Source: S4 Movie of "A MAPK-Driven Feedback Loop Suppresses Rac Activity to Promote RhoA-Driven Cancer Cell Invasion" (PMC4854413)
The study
The authors combine a Boolean model of EGF receptor signalling with experiments on migrating cancer cells, to study how the GTPases Rac1 and RhoA are controlled at the front of cells moving in 3D matrix.

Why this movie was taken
It compares control and Eps8 knockdown cells when MEK1/2 is inhibited. Eps8 is part of the Sos1-Eps8-Abi1 complex, which can activate Rac1. A2780 ovarian cancer cells on cell-derived matrix carry a Raichu FRET biosensor; all were treated with cRGDfV (an αvβ3 integrin inhibitor) and the MEK1/2 inhibitor PD184352. Four panels, different cells: top, Rac1 probe; bottom, RhoA probe; left, control siRNA; right, Eps8 siRNA. Colour is the FRET ratio, not protein amount: red is high GTPase activity, green is low. Pixels outside a thresholded cell mask are black. Spinning disc confocal, 63x, one frame every 15 s, clock 0 to 285 s. No scale bar; the direction of migration is not marked.

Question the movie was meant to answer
With MEK1/2 inhibited, does Eps8 knockdown alter Rac1 or RhoA activity in migrating cells, and if so where and how?

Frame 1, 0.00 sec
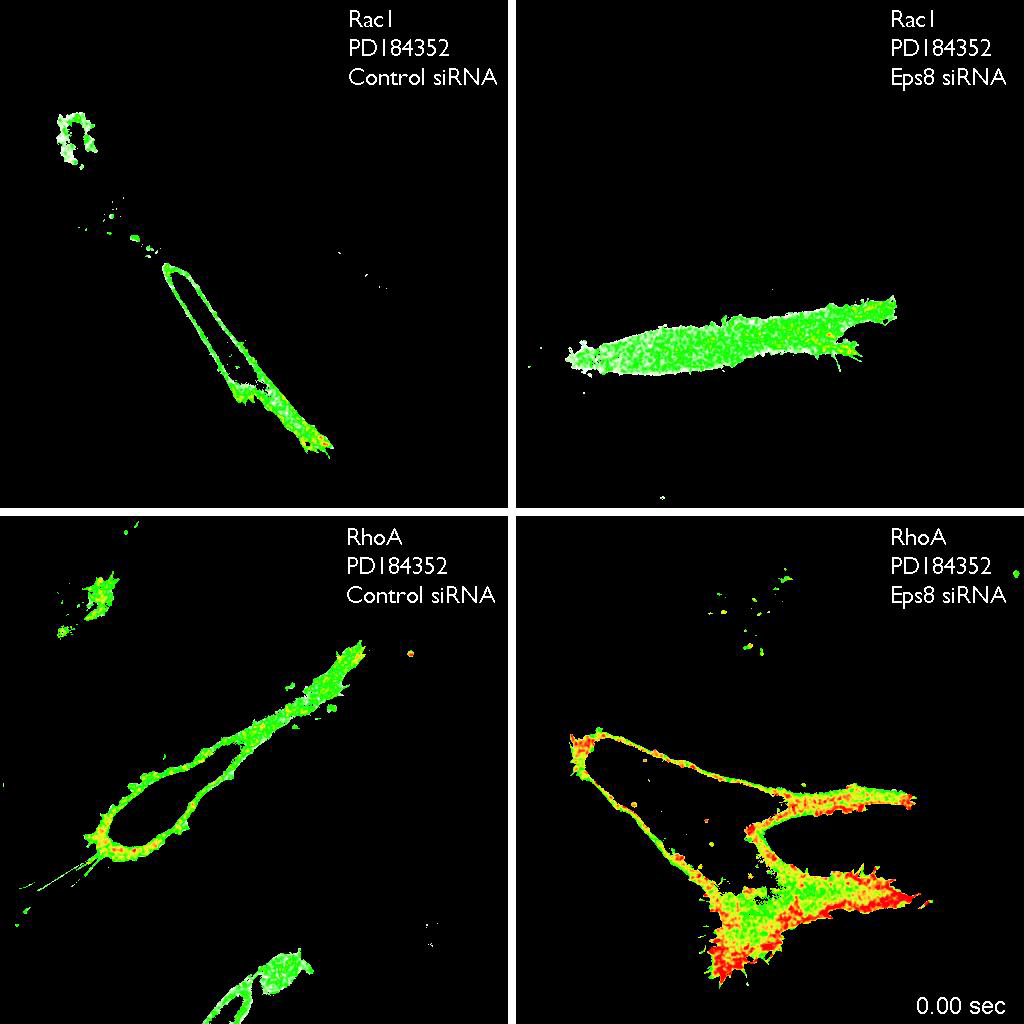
Each panel shows elongated A2780 cells on cell-derived matrix, with a biosensor reporting where Rac1 or RhoA is in its active, GTP-bound state. Rac1 generally drives branched-actin, sheet-like protrusion, while RhoA promotes actomyosin contraction and formin-built actin; the two often antagonise each other. In other work on these cells, blocking αvβ3 speeds α5β1 integrin and EGFR recycling, and favours RhoA-rich, spiky fronts with low Rac1. Sos1-Eps8-Abi1 could raise Rac1 downstream of EGFR, and MEK-ERK signalling may restrain that complex. With MEK blocked, removing Eps8 tests whether Rac1 at the front depends on it and whether its loss releases RhoA.

The cells are already polarised. The control cell concentrates active Rac1 at the tip of its narrow, spiky protrusion, whereas the Eps8-depleted cell has low Rac1 through its body and only a few modestly active patches near its forked end. Control RhoA is modest, strongest around the rounded end trailing thin fibres, probably the rear, with some at the opposite tip. The Eps8-depleted cell has much higher RhoA along its broad, spiky protrusions, but also at its far end. Empty cell bodies are probably masked-out pixels, so activity there is unknown, and these are single cells.

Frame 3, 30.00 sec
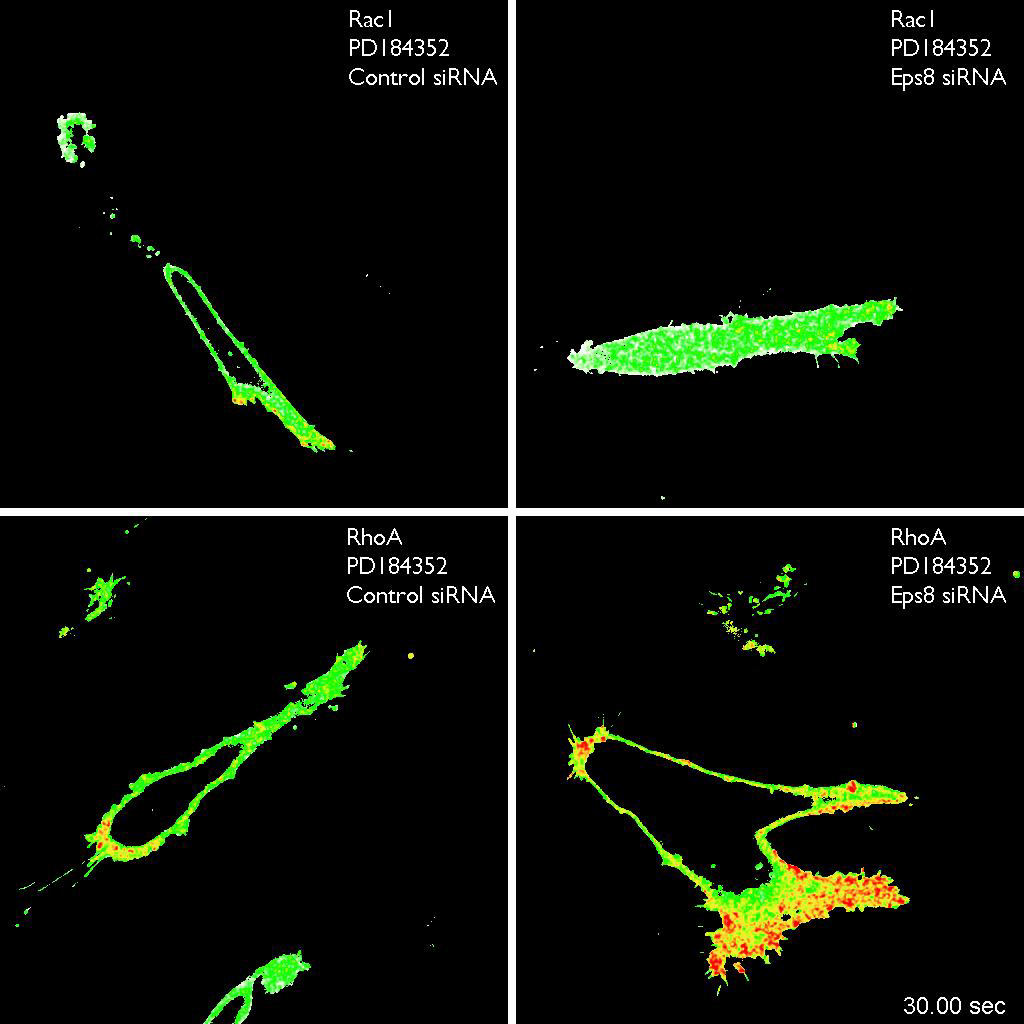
RhoA activity in the Eps8-depleted cell is being redistributed rather than switched off. Within 15 s, active RhoA falls along the thin cell sides and through most of the narrow branch, while a hot spot strengthens at a small bulge on that branch. In the broad protrusion, the continuous band along the lower margin breaks into patches spread across it. GEFs and GAPs can turn RhoA over on this timescale, probably letting local pulses replace one another. However, more of a neighbouring cell appears at the same step, so a small focus shift may contribute. The protrusion's pointed tip becomes blunter without a clear advance, while the far end extends fine spikes.

In the control cell, active Rac1 stays at the tip and rises in the small side lobe at 15 s, then holds there with patches at the lobe's edge as the lobe enlarges. This suggests that Rac1 is activated locally at protruding edges, although the thin cell sides rise at the same step, so part of the increase is cell-wide or ratio drift. The Eps8-depleted cell still has only weak Rac1 patches at its fork, although it keeps thin spikes there, so these do not seem to need high Rac1. Control RhoA dips at 15 s and returns by 30 s in step with a neighbouring cell, so ratio drift probably explains it.

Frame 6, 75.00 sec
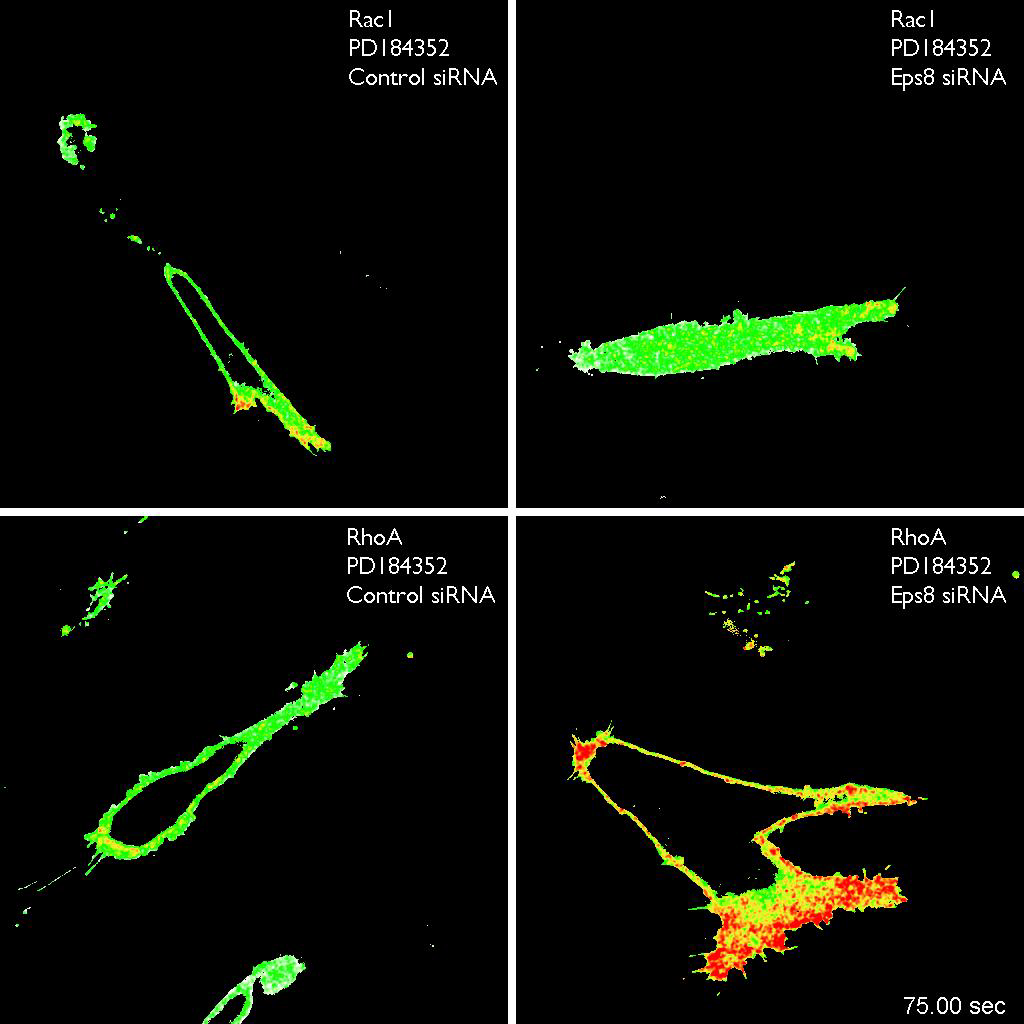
RhoA activity in the Eps8-depleted cell rebounds after a further dip. By 60 s, active RhoA has climbed at the end and lower margin of the broad protrusion, the underside of the narrow branch and the far end, and it stays high at 75 s. The inner base of the broad protrusion remains lower, so activity is strongest toward its edges. The neighbouring cell's fragments hardly change at this step, which favours a rise within this cell, perhaps a shift in its GEF-GAP balance, though focus could still add to it. The protrusion does not advance, but a thin spike extends from the narrow branch, which would fit formin-driven actin.

In the control Rac1 cell, active Rac1 rises through the cell and most strongly at the side lobe, which keeps enlarging while the main tip draws back slightly. A growing, Rac1-rich lobe fits Rac1-driven branched actin. Since Rac1 rises at the tip too, the two sites do not visibly compete for it. Rac1 in the Eps8-depleted cell rises, falls and rises again across its body, so this is flicker rather than recovery; its upper fork nevertheless shows a new fine spike. Control RhoA fades at the rounded end, but a neighbouring cell fades with it, so this is probably ratio drift.

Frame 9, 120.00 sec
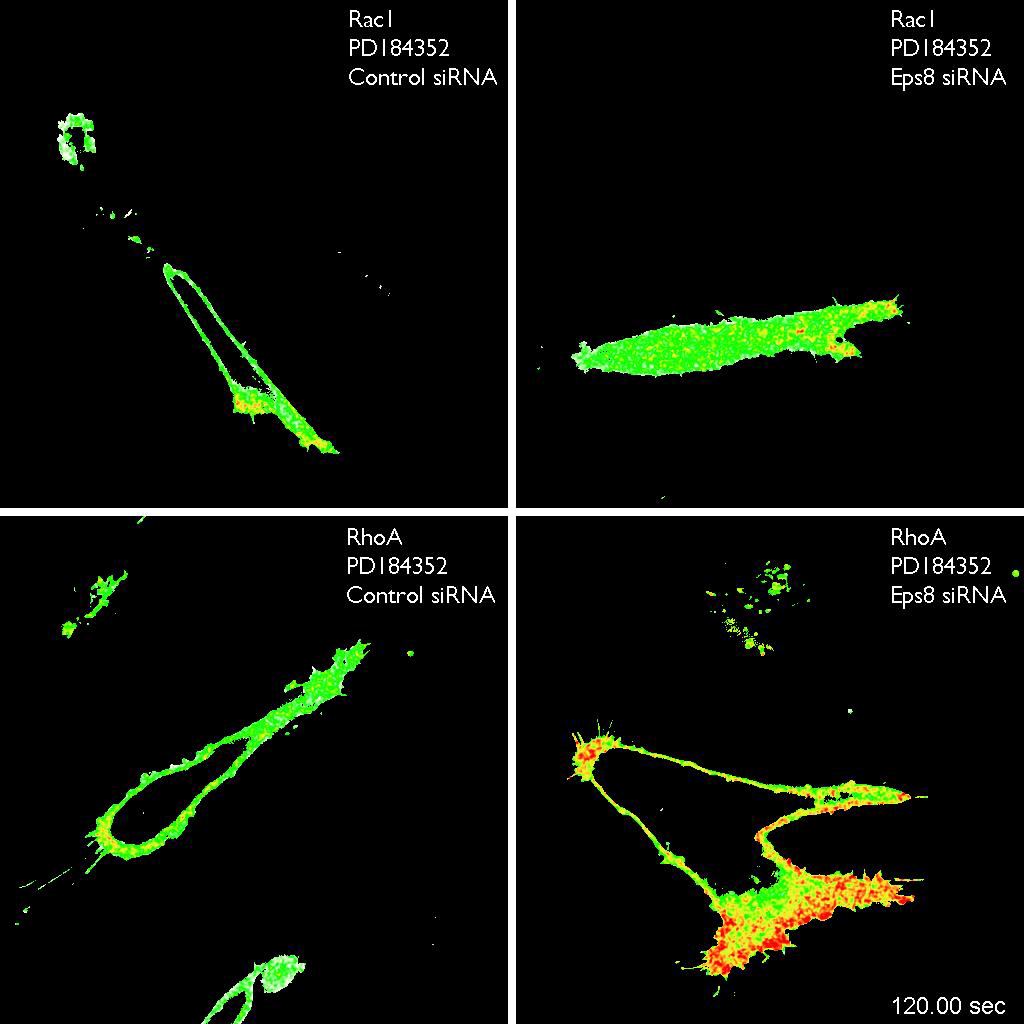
RhoA activity in the Eps8-depleted cell subsides again but keeps its spatial bias. Active RhoA dips at 90 s, partly recovers and is lower by 120 s along the thin sides, through the narrow branch and at the inner base of the broad protrusion, while its lower margin and outer end stay high, suggesting sustained local activation there. The neighbouring cell's fragments also fall in the last step, so shared focus or ratio drift probably contributes to this decline. The broad protrusion extends a long, thin spike and the far end bristles with more, so spikes grow even as average RhoA falls.

In the control cell, active Rac1 at the tip and side lobe dips, recovers by 105 s and falls again, with the thin sides moving in step, so much of this swing is cell-wide or ratio drift. The lobe widens further while the tip tapers and advances slightly, so both sites remain in play. Rac1 in the Eps8-depleted cell drops, then by 120 s climbs through the whole cell, even at the opposite end, to its highest level so far. Its fork is the hottest part and briefly matches the control tip and lobe, yet no broad protrusion forms. Control RhoA rises at 90 s and falls back by 105 s together with its neighbour, so it shows no clear change of its own.

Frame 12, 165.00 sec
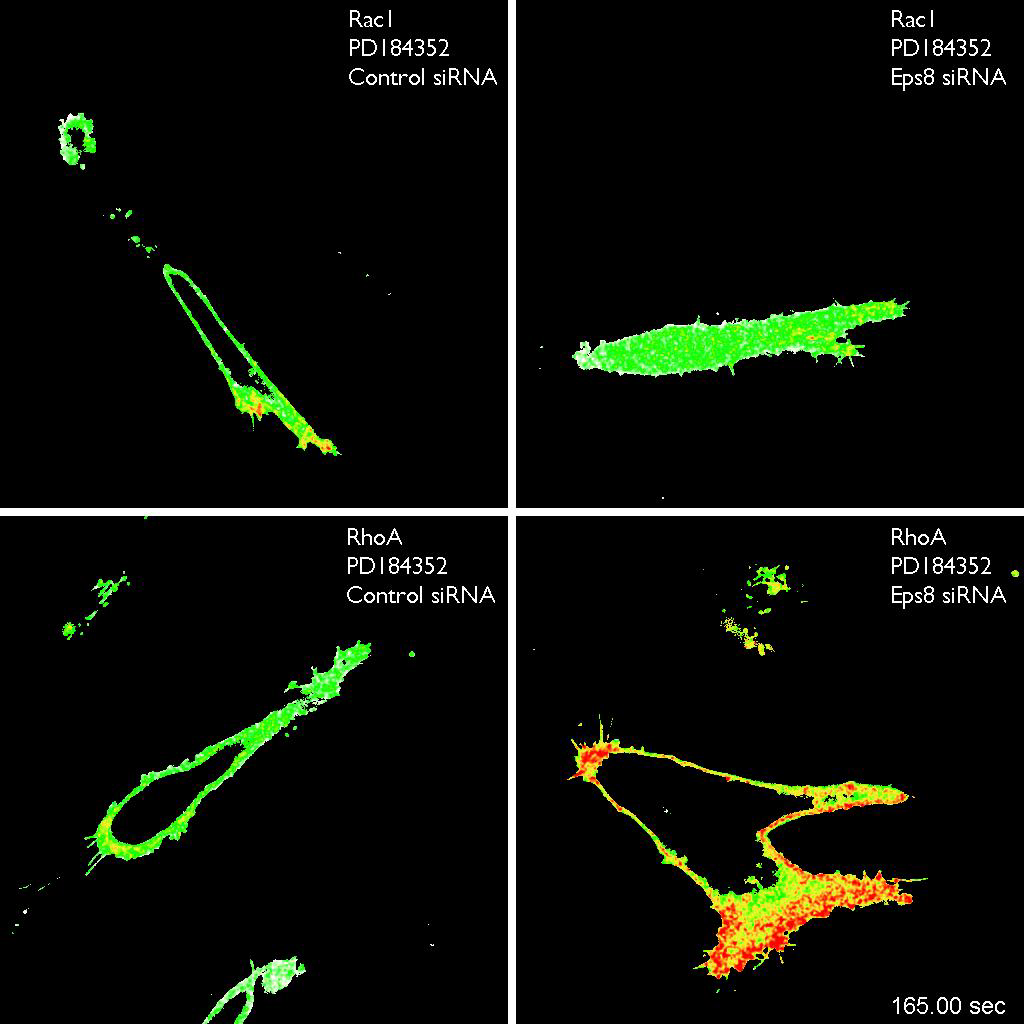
RhoA in the Eps8-depleted cell keeps its spatial bias while its overall signal swings: at its highest so far at 135 s, lower at 150 s, high again at 165 s. The neighbouring cell's fragments rise and fall in step, strengthening the case for shared focus or ratio drift in these swings rather than cell-wide GTPase pulses. What persists is more likely to be biological: active RhoA stays highest at the broad protrusion's outer end and lower margin and at the far end, and lowest at its inner base. The narrow branch loses its terminal spike while the broad protrusion keeps its long one, so high RhoA does not by itself dictate spike lifetime.

In the control cell, active Rac1 at the side lobe peaks at 135 s, dips and partly returns, again in step with the rest of the cell. The lobe stays well above the cell sides, with a hot patch toward its inner side, and puts out spikes; the tip also stays active. The Eps8-depleted cell's Rac1 instead fades in the body and fork, yet its upper fork lengthens slightly and new spikes sprout along the lower fork and underside, probably through actin assembly that needs little Rac1. Control RhoA rises at 135 s and then drops, as its neighbours do, staying strongest at the rounded end.

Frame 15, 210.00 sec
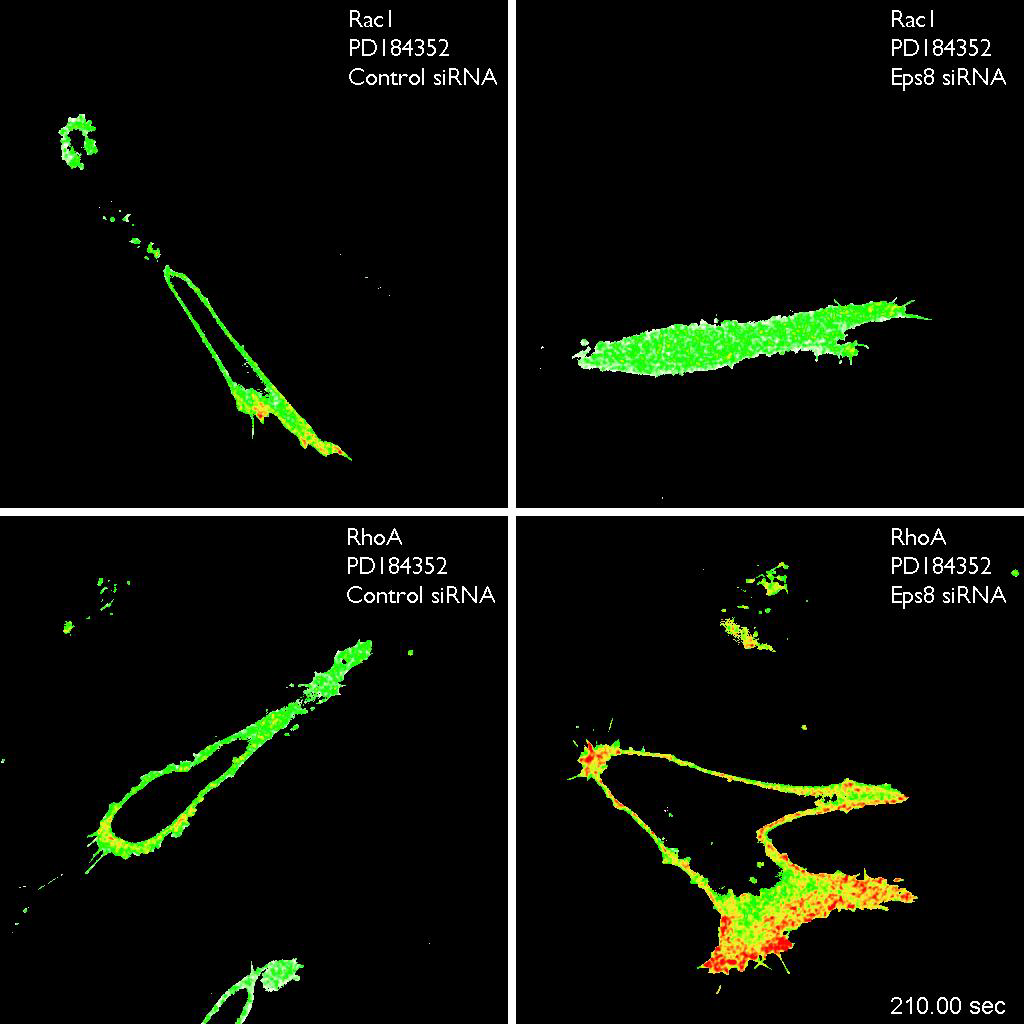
Spike growth and Rac1 activity separate further in the Eps8-depleted Rac1 cell. Active Rac1 drops by 180 s and stays low at the fork and through the body, yet the upper fork puts out a fine spike at 180 s that keeps lengthening through 210 s. The lower fork also extends a fine spike, which shortens by 210 s. Narrow actin bundles evidently grow here with little Rac1 signal, probably built by formins, though the movie does not show actin.

In the control cell, active Rac1 climbs at the tip and side lobe together and peaks at 195 s, then falls at both by 210 s. The thin sides follow the same course, so part of this swing is cell-wide or ratio drift, and it gives no sign that lobe and tip compete for Rac1. The lobe keeps a hot patch and lengthens a fine spike, while the main tip sharpens and extends one of its own as Rac1 declines.

RhoA in the Eps8-depleted cell drops by 180 s and only partly recovers, but activity still favours the broad protrusion's outer end and lower margin and the far end over the inner base. The protrusion's long spike shortens and only a detached stub remains by 210 s, while short ones appear along the lower margin, so spikes turn over without net advance. Control RhoA rises slightly, as does its neighbour.

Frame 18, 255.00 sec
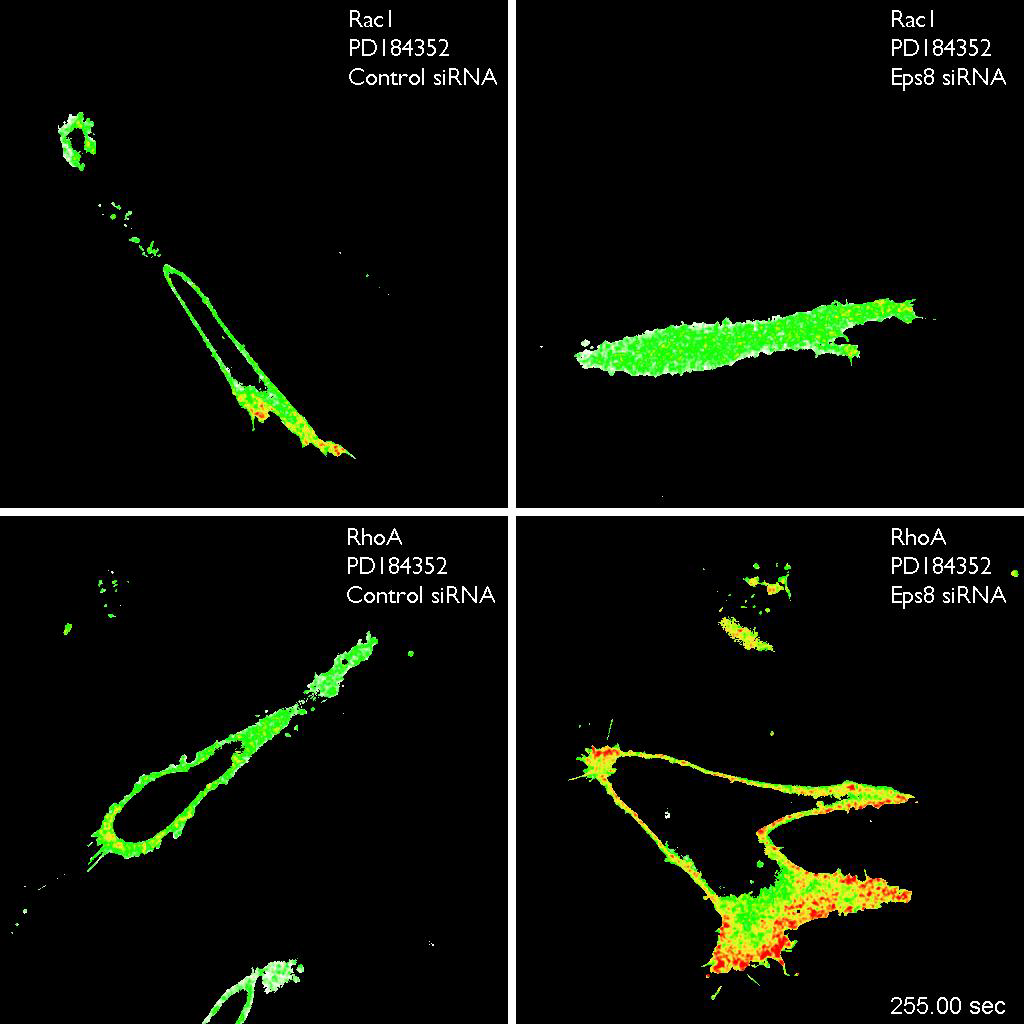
Active RhoA in the Eps8-depleted cell redistributes locally, while its overall level and bias hold. At the far end, activity spread through the spiky tuft gathers along one margin by 240-255 s, and the underside of the narrow branch regains hot spots. The neighbouring cell's fragments stay steady, so this rearrangement probably reflects local GEF-GAP activity more than ratio drift. RhoA remains high along the broad protrusion's lower margin and outer end, yet that end blunts and draws back slightly while the narrow branch lengthens slightly, so high RhoA does not guarantee advance.

In the Eps8-depleted Rac1 cell, the body of the upper fork now moves forward and broadens at its end, while the lower fork loses most of its spikes and narrows, so one branch is taking over. Rac1 rises only modestly, at 240 s, and through the whole cell. The upper fork's long spike lasts through 240 s, then at 255 s breaks into specks along the same line, so thinning below the mask threshold may explain its apparent loss.

The control Rac1 cell keeps active Rac1 at both lobe and tip, and the tip keeps its fine spike. The control RhoA cell pushes its narrow tip slowly forward while RhoA there stays low; its RhoA falls by 255 s along with its neighbour.

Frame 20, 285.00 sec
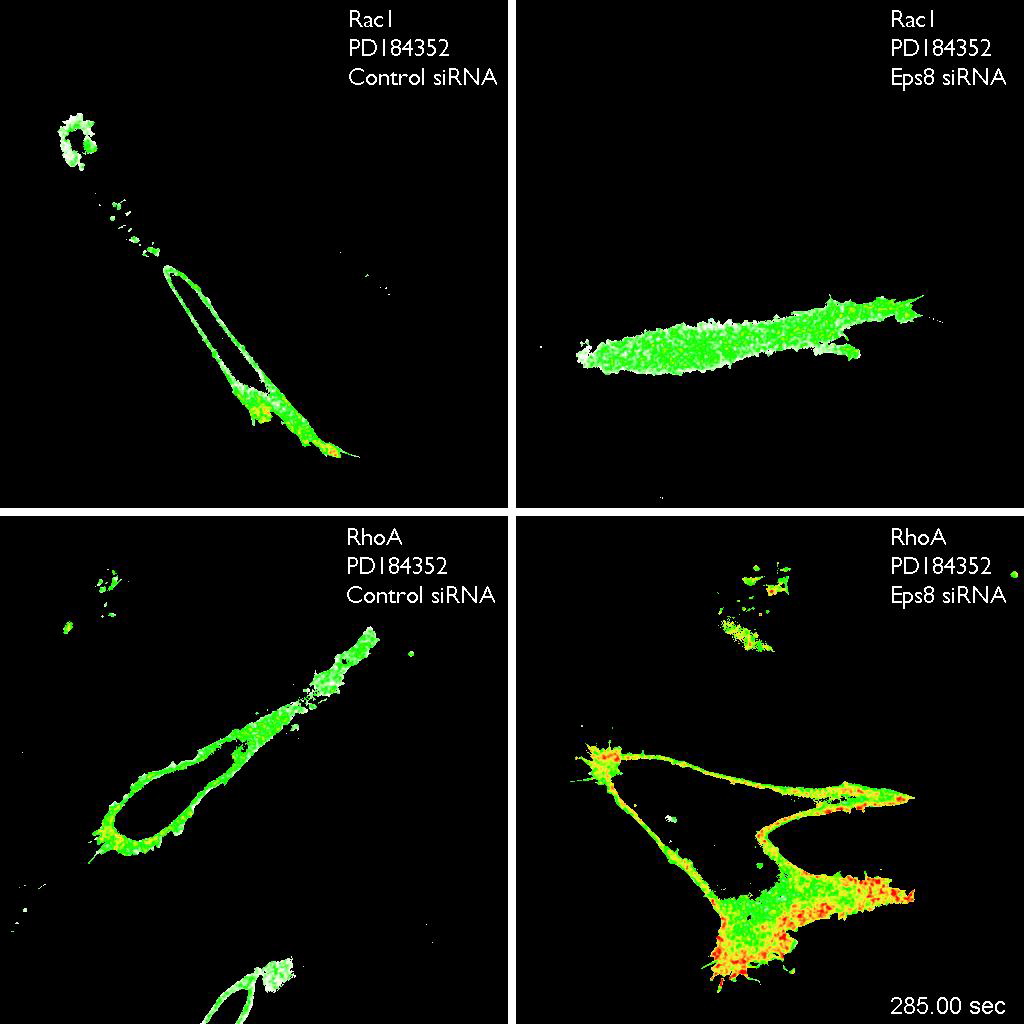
Active RhoA in the Eps8-depleted cell ends the movie with its original bias but at its lowest overall level: highest at the broad protrusion's outer end and lower margin and in a patch at the far end, lowest at the inner base. It holds through 270 s, including along the underside of the narrow branch, then drops by 285 s as the neighbour's fragments dim, so drift may contribute. The far end loses its long upright spike even though it keeps that RhoA patch.

In the control cell, active Rac1 falls at lobe and tip by 270 s and further by 285 s. The thin sides fall as well, so this decline is cell-wide or ratio drift, and the tip still holds a small hot patch above the rest of the cell while its spike lengthens. The Eps8-depleted cell's upper fork keeps short spikes, with specks still marking the line of its long one, while its Rac1 remains weak. Both fit spike growth that needs little Rac1. Control RhoA drops steeply at 270 s and largely recovers, but two neighbouring cells do the same, so the dip is almost certainly not GTPase switching; the cell's narrow tip advances through it.

Across the movie, these cells suggest that with MEK inhibited, Eps8 supports Rac1 at protrusions and its loss favours RhoA. One cell per condition cannot establish this.

